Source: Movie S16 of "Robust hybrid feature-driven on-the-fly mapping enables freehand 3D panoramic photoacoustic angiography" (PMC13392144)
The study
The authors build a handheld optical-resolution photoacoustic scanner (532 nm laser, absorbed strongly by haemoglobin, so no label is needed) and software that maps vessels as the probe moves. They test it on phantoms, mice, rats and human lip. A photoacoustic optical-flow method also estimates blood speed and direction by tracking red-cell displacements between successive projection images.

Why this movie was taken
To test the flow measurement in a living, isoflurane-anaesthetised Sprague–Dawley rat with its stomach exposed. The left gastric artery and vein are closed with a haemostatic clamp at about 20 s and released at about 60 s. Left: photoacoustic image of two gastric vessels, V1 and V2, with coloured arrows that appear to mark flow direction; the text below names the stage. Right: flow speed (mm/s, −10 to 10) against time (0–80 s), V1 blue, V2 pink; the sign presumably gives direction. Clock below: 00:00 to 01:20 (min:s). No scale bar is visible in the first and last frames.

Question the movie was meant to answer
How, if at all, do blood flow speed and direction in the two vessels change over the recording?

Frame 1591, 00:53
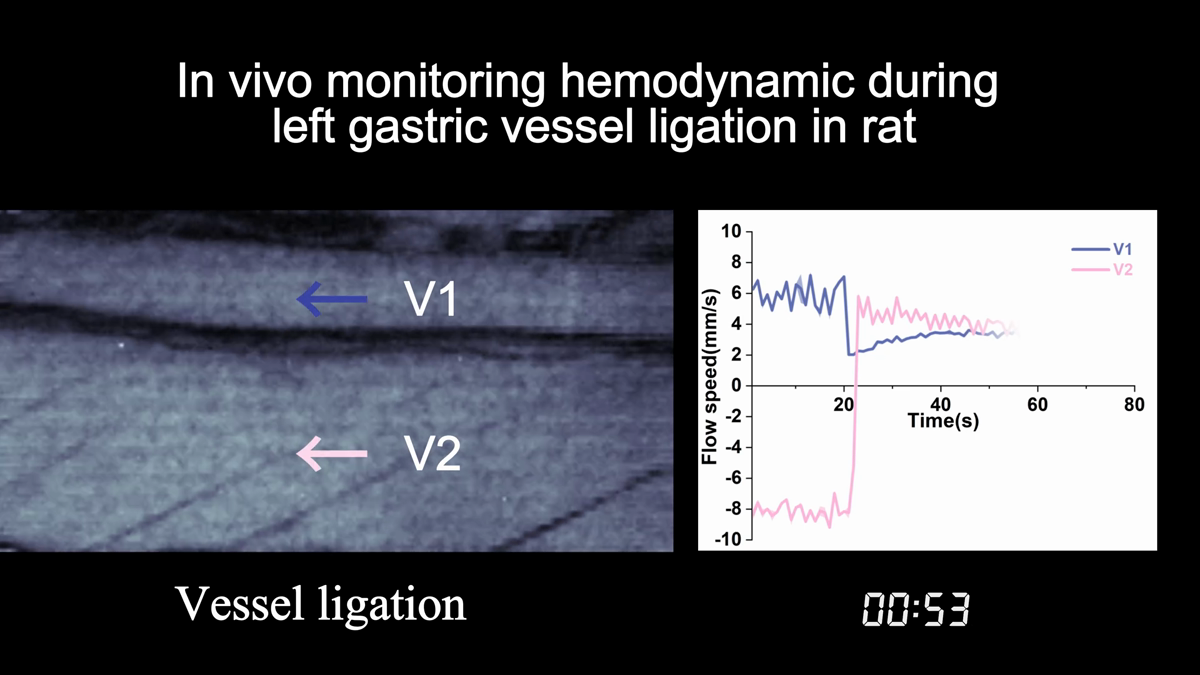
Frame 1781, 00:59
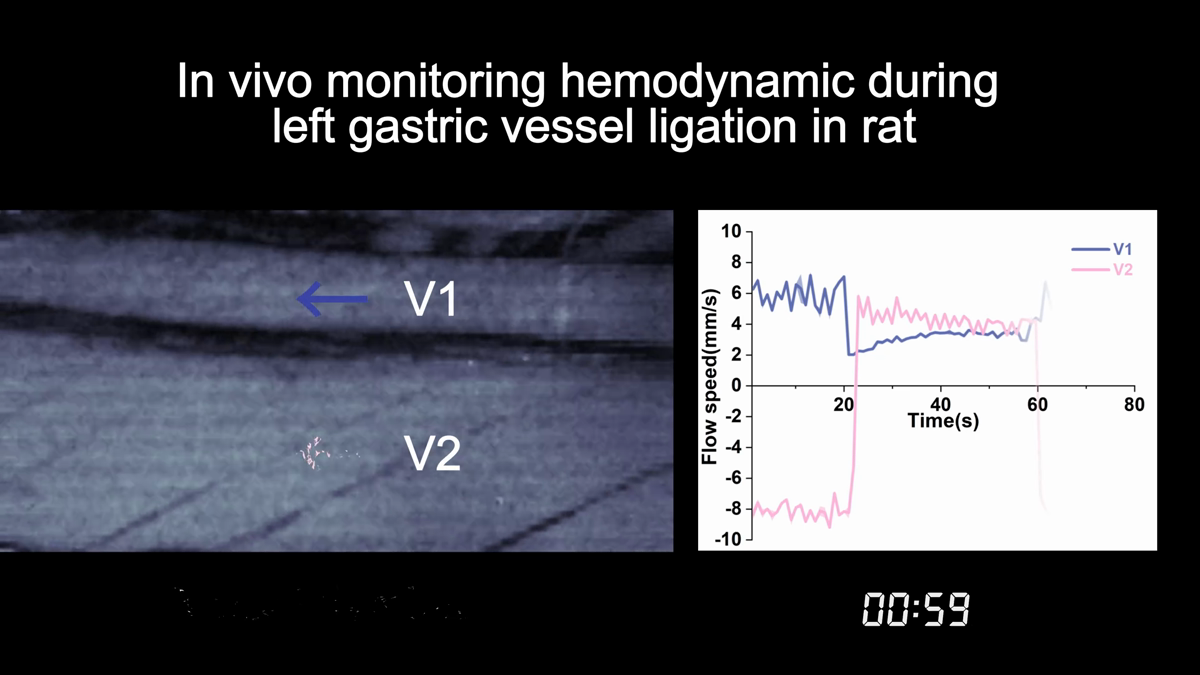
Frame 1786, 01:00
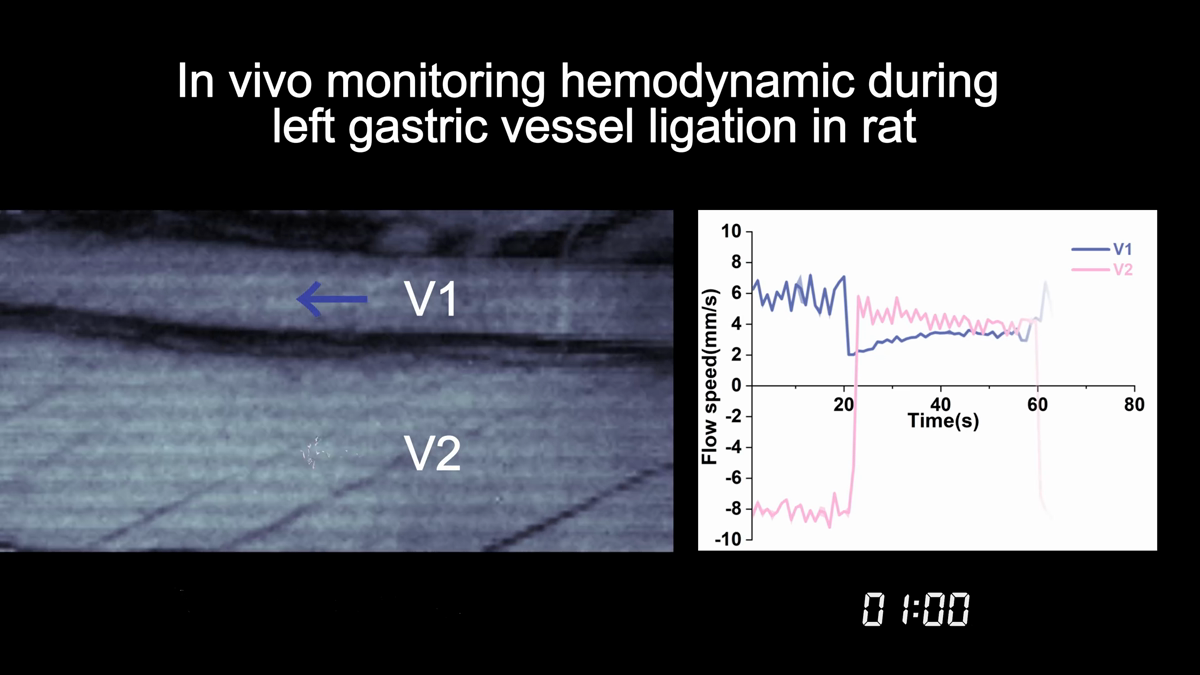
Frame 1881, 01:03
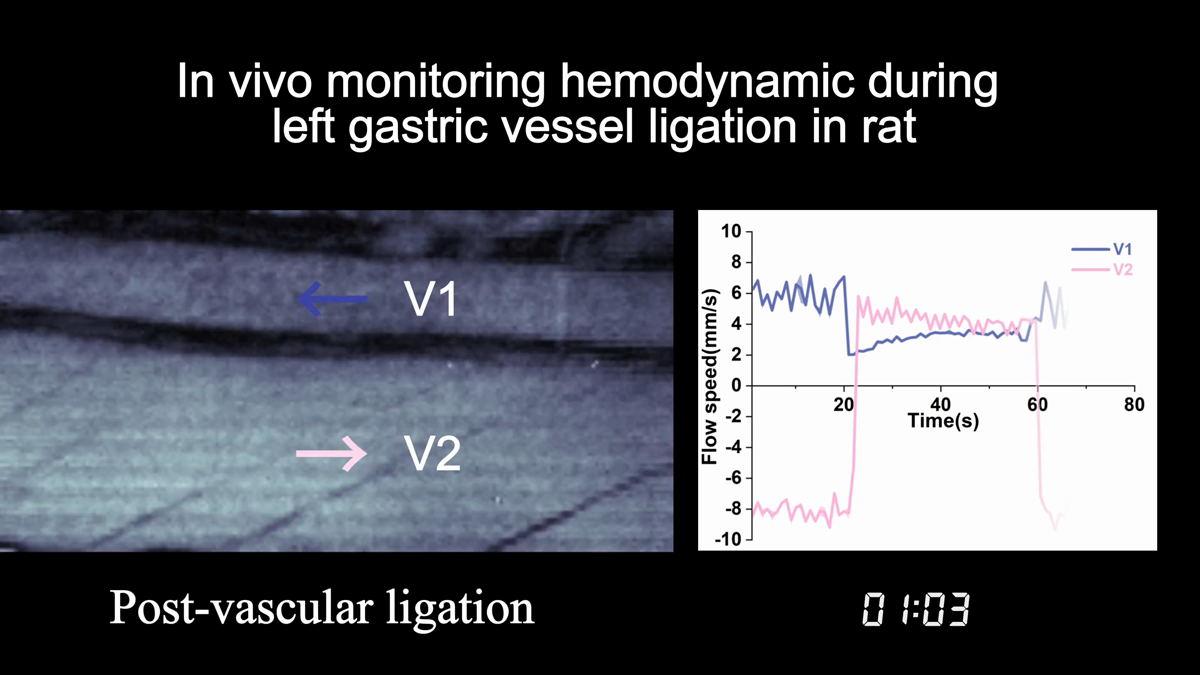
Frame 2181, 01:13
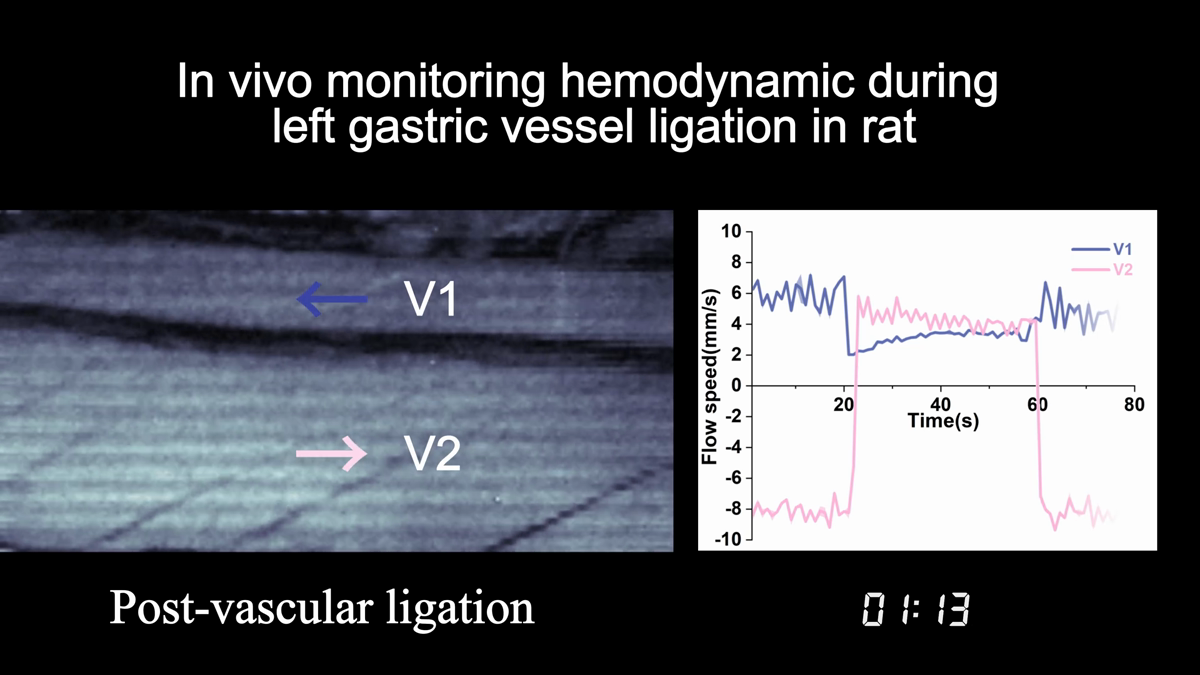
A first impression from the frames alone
V1 slips backward at release before a front of darker blood sweeps forward. Frames, as followed in the notes: V1 stalls near 00:58, slips back one to two diameters until about 61 s, and is then filled by darker blood entering from upstream. The plotted V1 speed is positive throughout, so the published trace misses the event. Inference: reopening jaws may briefly suck blood into a collapsed segment, or V2's sudden drainage may steal V1's supply before the main inflow returns. The front separates blood resident during clamping from newly arriving blood, so it acts as a label-free transit marker.

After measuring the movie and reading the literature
Blood briefly runs backward when a clamp opens
In one rat and one clamp release, blood in the smaller stomach vessel stalled, ran backward for one to two and a half seconds depending on position, met blood coming the other way, and was then swept out behind a darker front, although the published speed trace shows only forward flow.

This is one release in one rat. No repeat, no view of the clamp jaws and no image of an outlet exist, so what happened can be measured but its cause cannot be tested.

When the clamp opens, V1 does not simply speed up. Space-time plots on tissue-locked frames show leftward streaks that slow, stand upright, tilt the other way, then return. During the clamp, 212 of 212 image pairs move forward at both ends. At about 57.7-58.1 s V1 stalls, together with V2. It then runs backward: between 58.2 and 59.5 s, 4 of 4 resolved left pairs and 3 of 3 resolved right pairs, although about half the pairs there are unresolved. From 59.5 to 60.7 s the right end has stopped slipping and turns forward while the left is still backward in 7 of 8 pairs; 5 of 8 are strictly opposed.

This is blood and not tissue. The tissue jumps at 1741-1746, which makes that first step insecure, but later, with fixed structures still, the two ends move oppositely.

A darker patch enters at about 59.5 s, hesitates and sweeps the vessel by about 64 s, leading in the centre as carried blood should. Successive positions darken in turn, so it is no cross-fade. The first reader was therefore right about the event, except that the whole length slips back only at first.

The convergence is the best clue. From 1776 to 1821 it is -5.5 to -6.5 px per image in 11 of 11 pairs, while 0 of 212 clamp pairs reach -3; the velocity step lies near x 390-510 in strips above and below the label. V1's width barely changes. I infer an outlet there. Against this, the 1746 pair shows none (+3), two later pairs show more (-9, -10), and no branch is visible. So the outlet cannot explain the first backslip, for which jaw suction or earlier opening of the vein remain open.

The paper says only that velocities return to baseline, and Fig. 7h keeps V1 positive. Its modal-speed filter could hide a brief split flow. The front's transit implies about 0.4-0.6 mm/s where the trace reads 4-6.6, so absolute plotted speeds need caution.

The nearest paper opened shows reversal in rat arterioles at occlusion, not release (PMC7067739). What may be new is the release transient with opposed streams. The deciding test is repeated releases, artery and vein separately, with the unlabelled raw images.

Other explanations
1. Suction into lumen reopening under the jaws (first reader). For: at 1746-1781 all 3 resolved right-side pairs also run toward the clamp, and no convergence is seen at 1746. Against: does not explain opposed streams at 1791-1816; the imaged V1 was not collapsed, though the clamped part was not imaged. About 20% as the main cause; it may well drive the first second.
2. Vein opening before artery (V2 drainage steals V1's supply). For: joint stall. Against: order of release unknown, V2 too fast to track after 1741, and alone it does not place the convergence inside V1. About 20%.
3. Tissue or probe movement. For: a 10 px jump at 1741-1746 and handling speckle at about 1706-1741. Against: opposite motion of the two ends with still tissue. About 3%, except that the 1746 step is individually insecure.
4. Cross-fade, splice or aliasing. Against: no splice, 212 of 212 forward control pairs, smooth passage through zero. About 3%.
5. Something else, e.g. an elastic or respiratory surge: about 4%.
Focus change as the cause of the front: rejected, since positions dim in turn. Why the new blood is darker (haematocrit, oxygenation, aggregation) is untested.

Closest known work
Nearest opened: PMC7067739. Rat pial arterioles reverse red-cell flow immediately after distal MCA occlusion. Same: collateral-fed reversal in a rat microvessel, tracked by red cells. Differs: on occlusion, sustained, brain, and the authors say reperfusion was not studied. Left as new: a seconds-long reversal at RELEASE, opposed streams within one vessel, and the label-free front.
PMC11138401 (opened): laser speckle through occlusion and release, rabbit veins and sheep MCA; speed index, no backflow in passages read.
PMC10419297 (opened): optical flow underestimates fast or complex red-cell motion; method only.
PMC6868204 (opened): label-free photoacoustic red-cell tracking at 125-137 um/s; no occlusion in passages read.
PMC7381676, PMC9270315: seen in search lists, not opened.
Nine searches found no match; they cover titles and abstracts of open papers only, so absence is weak evidence.

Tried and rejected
- First registration saturated at -12 px; redone with wider search.
- 'Gap static' strip moved like a vessel and failed as a control; replaced by fixed spot and wall. Static V2-line boxes in a check also gave unstable shifts (up to 14 px, often low correlation) and were not relied on.
- Upper strip gave false zero peaks outside the clamp.
- First null was poor (95% at 0.50) because of row banding, and several left steps came out at -25 to -36; fixed by filtering along the vessel.
- My earlier claim of a nearly constant 8-10 px mismatch mixed one- and two-image steps; corrected in a check to -5.5 to -6.5 px per image for 1776-1821, with +3 at 1746 and -9/-10 later.
- At clamp onset a small mismatch (median -1 per image) was seen, too small to claim a branch draining then.
- Lower strip at x 390-450 during clamp gave 0 from label contamination, so the site there rests mainly on the upper strip.
- Baseline, late post-release V1 and post-release V2 were not trackable at the kept 6 Hz.
- No branch seen.

